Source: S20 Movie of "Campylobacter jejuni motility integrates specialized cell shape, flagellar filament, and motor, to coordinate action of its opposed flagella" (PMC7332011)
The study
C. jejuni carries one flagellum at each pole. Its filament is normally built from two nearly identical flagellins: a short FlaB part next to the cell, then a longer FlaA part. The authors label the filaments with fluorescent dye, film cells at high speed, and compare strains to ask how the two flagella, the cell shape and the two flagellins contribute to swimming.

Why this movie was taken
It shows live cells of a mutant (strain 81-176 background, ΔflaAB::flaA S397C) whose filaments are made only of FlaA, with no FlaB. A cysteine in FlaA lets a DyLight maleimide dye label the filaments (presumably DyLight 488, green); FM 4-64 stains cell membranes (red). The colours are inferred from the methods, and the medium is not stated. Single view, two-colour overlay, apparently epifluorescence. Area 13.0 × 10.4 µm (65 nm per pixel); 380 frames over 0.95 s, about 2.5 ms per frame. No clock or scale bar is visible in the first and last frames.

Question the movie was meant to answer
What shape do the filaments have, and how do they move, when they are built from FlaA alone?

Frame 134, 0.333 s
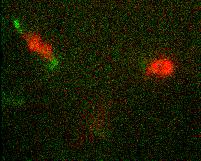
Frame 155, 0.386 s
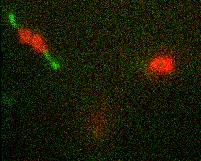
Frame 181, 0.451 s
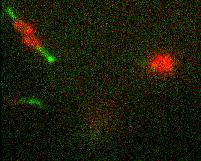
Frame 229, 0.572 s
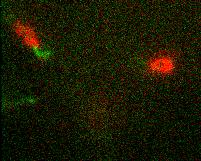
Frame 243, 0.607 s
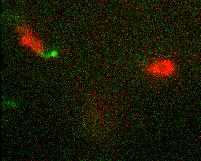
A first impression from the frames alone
The straight filament and the 'hook' may be one rigid arc seen from different sides, not a filament folding at a soft base. At 0.351-0.451 s this filament looks straight with a bright end. At 0.461 s it is kinked near its tip, at 0.486-0.572 s it is a stable C-shape in the image plane, and at 0.597 s it curves the other way. A short, rigid, curved piece of helix turning about the cell axis would give this series: when the curve points along the line of sight, the filament looks straight and the end seen along its length looks bright. Note 12 took the C-shape as folding where FlaB would normally lie. On this reading FlaA alone holds a fixed curve of less than one helical turn and no soft base is needed. A change of helical form at about 0.46-0.49 s is a third option.

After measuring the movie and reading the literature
Straight filament and hook: one curve or bending?
In one cell in one movie, a bacterial flagellum made of a single protein looks straight while it flickers from side to side and hooked when it pauses; one fixed curve can match both views roughly as well as a freely bending line, so the movie cannot tell a change of view from a change of shape.

What could not be tested comes first. The bend could not be placed along the filament, no twisted or shape-switching model was fitted, and a straight rod with uneven labelling was not tried. The finding rests on 1 filament in 1 cell in 1 movie. The movie therefore does not decide between a changing view and a changing shape.

The observation is sound. From frame 139 to 190 the filament reaches about 1.25 um along the cell axis with a bright end; by frame 200 it is a hook reaching 0.78 um, and stays hooked to 236, with visible contour almost unchanged. Reading every frame adds that the extended filament is not still: its slight bend reverses in 11 of 12 and 15 of 16 possible steps, then drops to the chance level in the pause. When motion resumes, the hook swaps sides at 239, 242, 245 and 247, as a rotating curved piece would. Rotation is inferred and its rate is aliased.

A rigid arc does better than expected. One spinning planar arc fits the extended, pause and restart frames about as well as a flexible 2D arc. With orientation free, one arc serves extended and restart frames, at a cost of 66 units on the pause frames. Evenly labelled straight rods fit the extended frames worse. But three results go against it: the pause frames alone prefer a tighter curve that fits the extended frames badly; the spinning version cannot fit all three groups without loss; and the tip is bright in some side-on hooks too, so a bright end does not prove an end-on view.

Viewing angle alone also needs unusual timing. The fitted tip lies near the edge-on position in 40 of 52 extended frames, against 4 of 12 restart and 0 of 9 pause frames. The remaining 12 overlap the pause values, and sampling near half the frame rate could hold one view briefly. This lowers the idea without excluding it. A pivot at the base, helped by an apparent cell tilt, or true straightening under rotation are at least as likely.

The paper partly covers this. Its Fig 5B shows an all-FlaA filament bent at rest and straight in flow, which supports real straightening; its caption calls rotating all-FlaA filaments straight. The passages read do not consider projection. Of its figures only Fig 5 was viewed. What remains new is small: for this filament, straight may not mean straight in three dimensions. Faster filming or two focal planes would test it.

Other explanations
1. Viewing angle alone (rigid arc spinning about nearly the cell axis at a fixed base angle): about 25%. For: one such arc (29 px, 100 deg) fits about as well as the flexible 2D arc in every group: R2 0.715 v 0.699 (139-152), 0.681 v 0.656 (172-191), 0.596 v 0.599 (9 pause frames), 0.650 v 0.656 (12 restart frames). Against: summed cost above the best is 35 + 47 for extended and pause but 185 for restart; the best compromise is 58/54/93. Pause fits move the base about 5 px. Phase coverage: fitted sideways fraction of the tip is below 0.3 in 40 of 52 extended frames (28 of 33 without defocused 153-171), against 4 of 12 restart and 0 of 9 pause frames. The other 12 of 52 reach 0.57 and overlap pause values (0.41-0.73). Successive frames are not independent, and near-200 Hz sampling in 139-152 could lock the view edge-on, so this does not exclude it.
2. Real straightening while rotating, relaxing in the pause: about 30%. For: axial reach falls 19 to 12 px as reversals stop, contour unchanged; source Fig 5B shows an all-FlaA filament bent at rest, straight in flow. Against: the evenly labelled straight rod fits poorly; uneven labelling or an end curl would have to be added.
3. Fold at a soft base: not separable; the curvature-position test was unstable. 
4. Change of helical form: about 10%, untested.
5. Recording artefact: very unlikely.

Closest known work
Nearest opened: PMC7332011 (source, passages): rotating all-FlaA filaments called straight, yet bent at rest and straightened by flow in Fig 5B. Left as new: a within-filament sequence of extended, hooked and side-swapping views in one cell, and the unresolved point that projection could contribute to 'straight'.
PMC6299084 (opened, passages): Shewanella putrefaciens FlaA-only filaments are left-handed helices with pitch and diameter different from wild type; a single-flagellin filament keeps a curve. Different species and flagellin order; no projection question in passages read.
PMC11839096 (abstract opening only, not opened): structural basis of curvature in Shewanella oneidensis flagella.
Two searches returned no closer title or opening.

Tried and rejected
Test named by the first reader as refuting (bend concentrated at the base): tried, unstable, segment scatter of tens to over 100 deg, so unanswered. Single-arc fit: done on 12 and 8 chosen frames and on every extended frame for one spinning shape; planar arcs only, no twisted arcs, no uneven-label 3D rod, no shape-switching model. Two focal planes and electron microscopy: not available. Dye-rich tip: not rejected; the tip is dim in the 219-228 average but bright in 206-215, and focus may explain either. Rotation rate: aliased. Frames 153-171: defocused, R2 about 0.5. 'Axial reach must be constant' as a disproof of rigidity: dropped, because the cell tilts and the fitted base moves.

